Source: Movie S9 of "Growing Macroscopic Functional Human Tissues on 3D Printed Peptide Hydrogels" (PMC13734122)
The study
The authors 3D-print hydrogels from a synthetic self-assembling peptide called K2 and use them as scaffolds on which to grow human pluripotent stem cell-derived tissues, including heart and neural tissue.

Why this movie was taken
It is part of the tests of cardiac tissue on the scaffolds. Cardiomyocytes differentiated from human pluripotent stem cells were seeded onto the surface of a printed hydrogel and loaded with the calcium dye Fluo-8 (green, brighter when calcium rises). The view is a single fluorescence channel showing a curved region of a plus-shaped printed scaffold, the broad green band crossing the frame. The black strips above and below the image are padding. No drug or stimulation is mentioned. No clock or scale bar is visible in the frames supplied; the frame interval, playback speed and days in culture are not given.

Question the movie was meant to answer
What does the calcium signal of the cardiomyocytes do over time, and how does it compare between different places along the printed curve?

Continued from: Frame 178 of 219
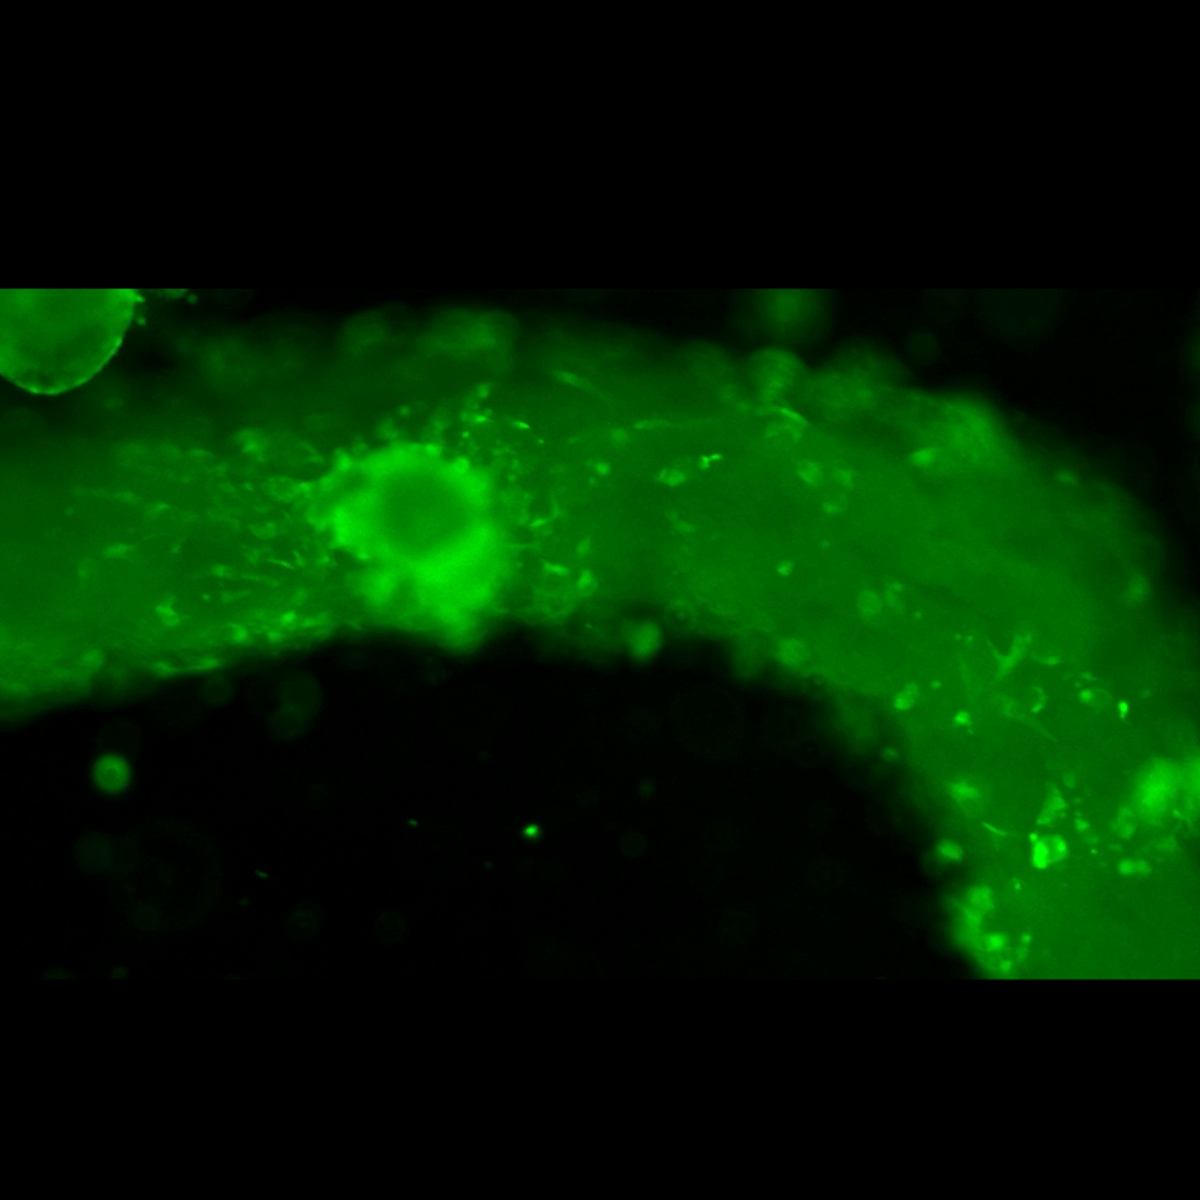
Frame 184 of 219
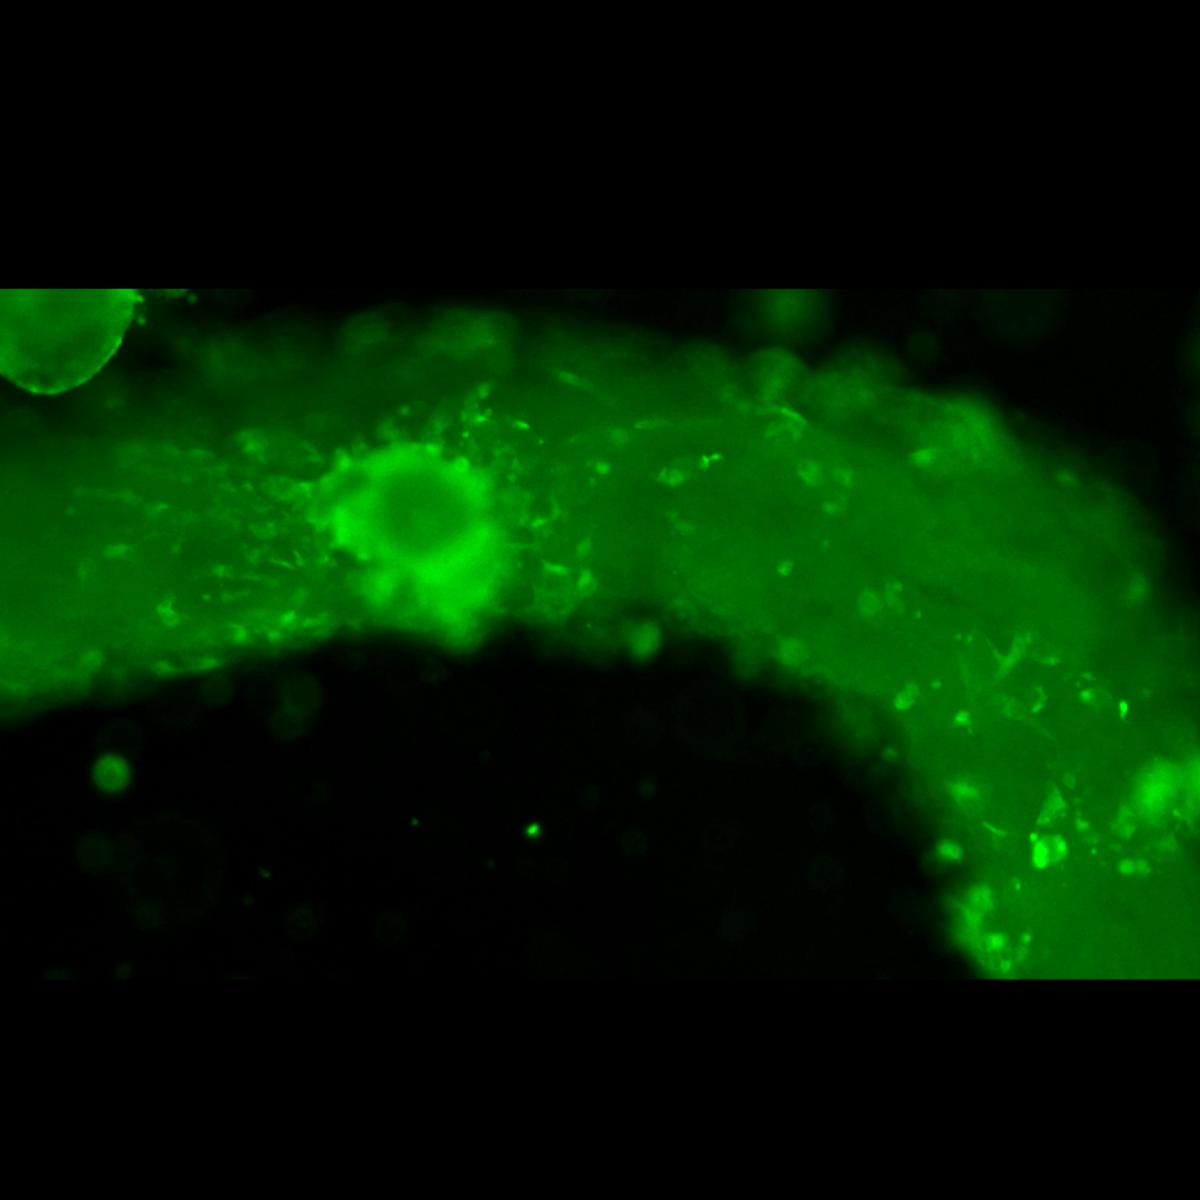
Cardiomyocytes on the bend remain in diastole, with the fifth transient due but not yet visible. The lead mound and outer rim show no step up through frame 184, and the far arm's layer fades slightly. The image shown at 184 was already on screen at frame 181, so the wait since the fourth rise is only established to about 44 frames, within the intervals of about 44 to 45 seen so far. This is therefore an ordinary resting phase, in which spontaneous diastolic depolarization presumably carries the pacing cells toward threshold, and it gives no evidence that the rhythm is slowing.

The late mound has begun to dim, and its out-of-step rise triggered no visible response in the resting lead mound, although that neighbour had largely recovered. That further favours weak coupling.

The branched cell sharpens again late in recovery, a third repeat consistent with relaxation, though focus change remains possible.

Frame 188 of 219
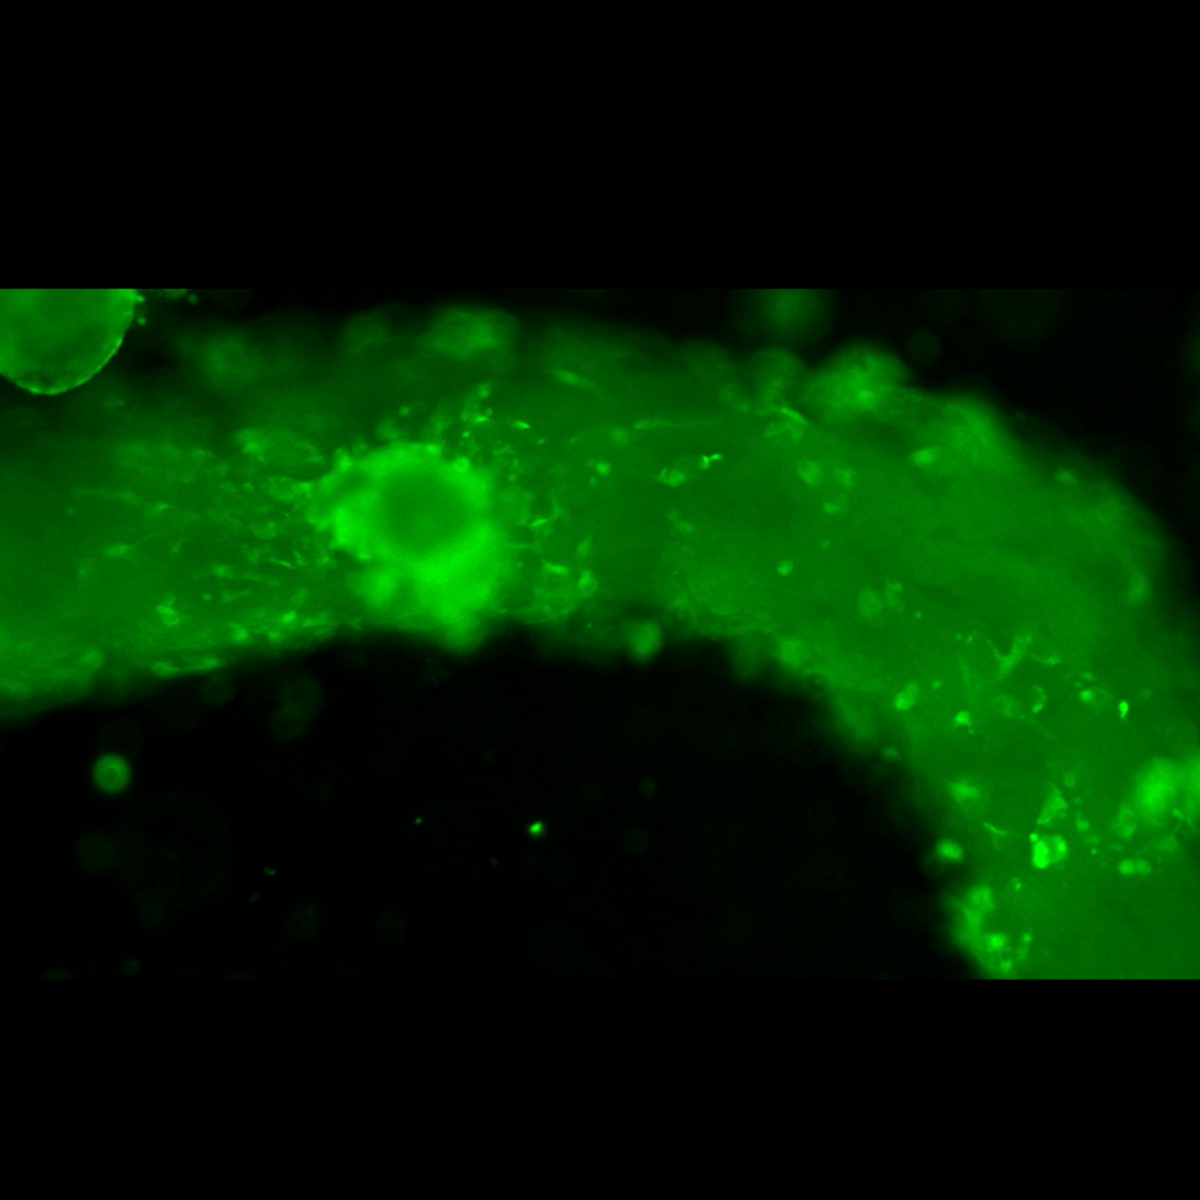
Cardiomyocytes on the bend have fired a fifth time, on schedule. Fluo-8 steps up at frame 185, when the outer rim is nearly fully bright and the lead mound only about halfway; the mound is strong by frame 188. The spacing from the fourth rise, 48 displayed frames, matches the earlier 44 to 45 within one refresh, so the bend is pacing steadily. Attached cells hold position and focus, supporting calcium release.

The far arm is still at rest at frame 185 and follows at the next refresh, frame 188: its outer mounds and the patch beside the ring-like cluster brighten strongly, the inner-edge layer farther along less so. The same order, rim, lead mound, cluster surroundings, arm, has held for five cycles with a similar lag each time. A repeatable, graded sequence is what a wave conducted through gap-junction-coupled cells would produce; two independent pacemakers would have to match in rate and phase throughout.

The late mound does not rise with its neighbour and keeps dimming, again showing poor synchrony despite contact.

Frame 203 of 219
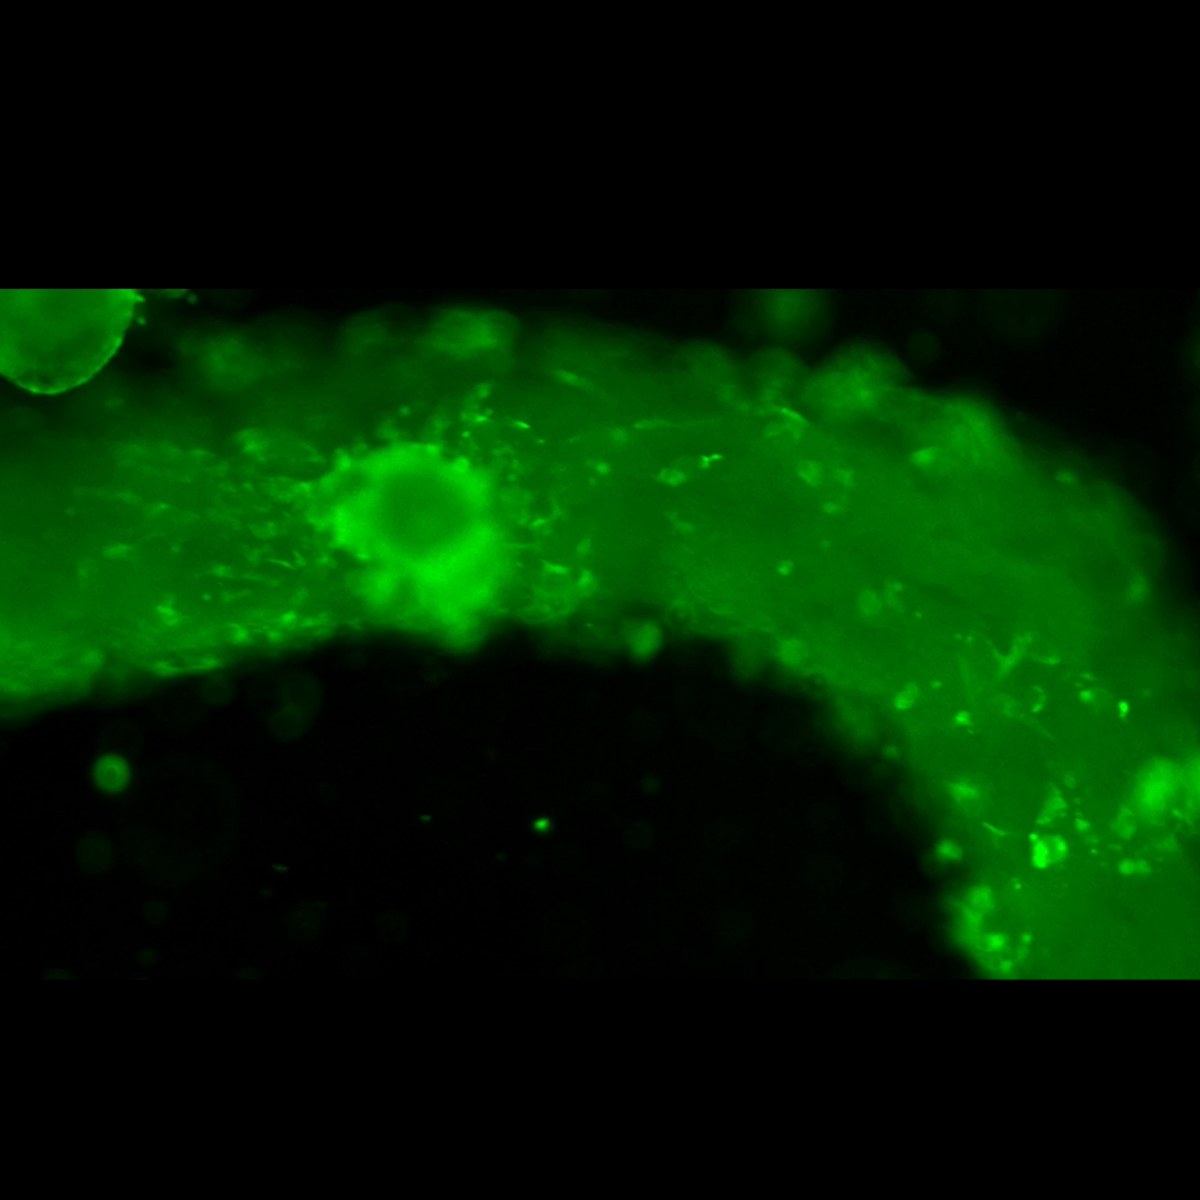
Cardiomyocytes on the bend pass their fifth peak and clear calcium. The outer rim starts to fall at about frame 195, while the lead mound holds its peak to about 198; both then decline to frame 203 with the layer across the bend. The decline is as slow and smooth as in earlier cycles, so calcium removal shows no sign of failing after five beats.

The far arm lags again. Its farthest layer completes its rise by about frame 195, and at frame 203 the layer and the outer mounds have begun to dim but keep well over half of their rise, while the bend's rim has lost most of its own. Recovery thus follows the same order along the curve as activation.

The late mound shows no new rise and keeps settling, although the roughly 14 frames that separated it from the bend in the third cycle have now passed. This further favours a slower local pacemaker, or conduction that often fails. Its previous intervals of about 71 and 59 frames would place its next rise beyond the movie's end, as would the bend's usual interval, so neither rhythm is likely to be tested again.

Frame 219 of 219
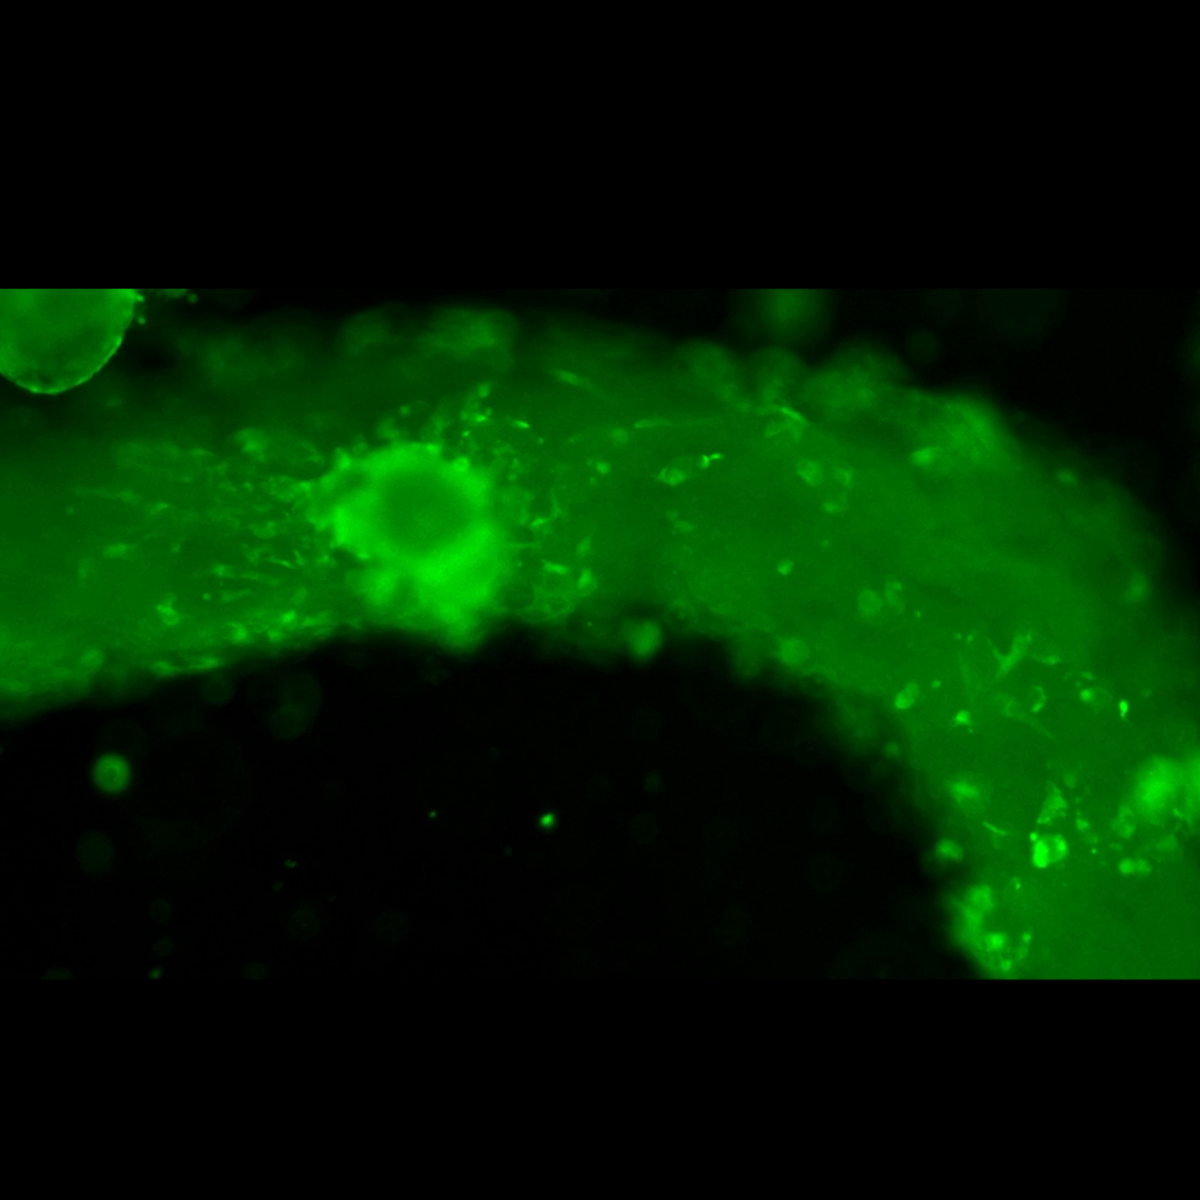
Cardiomyocytes along the curve end the movie clearing calcium from their fifth transient, with no sixth rise due or seen. The far arm, still bright at frame 203, now clearly recovers: Fluo-8 falls smoothly in its inner-edge layer and outer mounds. The lead mound on the bend fades too, so both regions return toward diastole. The late mound rests, with no fourth rise of its own. Thin processes beside the steady ring-like cluster sharpen again late in the decline, consistent with relaxation, though a focus change is not excluded.

Overall, the movie shows five calcium cycles on the bend, about 45 frames apart and regular within the sampling, with no stimulus mentioned. Each time the rise appears first near the outer rim of the bend and reaches the end of the far arm about five to six frames later, through the tissue around the cluster. That steady, graded lag favours excitation conducted along a coupled sheet, though closely matched pacemakers are not strictly excluded. The late mound fired only three times and at wandering delays, so most of the tissue on the curve beats in ordered sequence while at least one group touching it does not.

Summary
Human stem cell-derived cardiomyocytes on the scaffold cycle calcium with no stimulus mentioned. In such cells generally, an action potential admits calcium through L-type channels and triggers sarcoplasmic reticulum release; SERCA and the sodium-calcium exchanger then clear it. The Fluo-8 signal fits that sequence: each local rise is mostly complete within one to three image refreshes (the picture changes only every three to four frames), and each decline takes tens of frames.

Cardiomyocytes on the bend fired five times, at about frames 3, 47, 92, 137 and 185, about 45 frames apart and regular within the sampling. The outer rim of the bend brightened first, then the lead mound and the rest of the bend, then the tissue around the ring-like cluster, then the far arm, whose inner-edge layer rose mainly at about frames 6, 53, 98, 142 to 146 and 188 to 192. One mound touching the lead mound rose separately, starting near frames 35, 106 and 165. The ring-like cluster stayed bright with no clear transient of its own, which argues against bleaching as the cause of the declines. Both regions were recovering at frame 219. The scaffold shifted slightly early on and its focus varied, but contraction was not clearly resolved.

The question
The movie answers it in large part. Calcium rises and falls repeatedly, and different places along the curve share one rate but rise in sequence. The end of the far arm trails the outer rim by about five to six frames in every cycle, roughly an eighth of the interval, with intermediate places in between. Frames 137 and 185 show the bend rising while the arm rests; frames 49 and 96 show the rise partway along; frame 155 shows the arm still bright as the bend recovers. Frames 38, 113 and 170 show the out-of-step mound.

A steady, graded order favours a conducted wave, but without pacing or a cut the movie does not prove it. It also gives no beat rate in seconds or speed in real units. Blurred, overlapping cell layers prevent comparing true calcium amplitudes.

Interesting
1. The late mound fired three times against the bend's five, at intervals of about 71 and 59 frames and with delays behind the bend's latest beat of about 32, 14 and 28 frames. Probably a weakly coupled local pacemaker, less likely conduction that often fails; moderate to high confidence that it is out of step. Test with longer recording, connexin-43 staining and local pacing.

2. The same path of activation repeats in all five beats, from the outer rim of the bend, past both sides of the cluster, to the arm. This suggests one dominant pacing site near or beyond the rim and a continuous coupled sheet; moderate confidence, because the whole delay spans only one or two image refreshes. Test with fast voltage imaging, pacing from each end, cutting the strip or blocking gap junctions.

3. The ring-like cluster shows only a ripple of about 3% in time with its neighbours, which could be their out-of-focus light, although cells on both sides cycle. It could be non-myocyte, damaged and calcium-loaded, or too thick to reveal a small transient; low confidence. Test with troponin and viability staining and confocal calcium imaging.

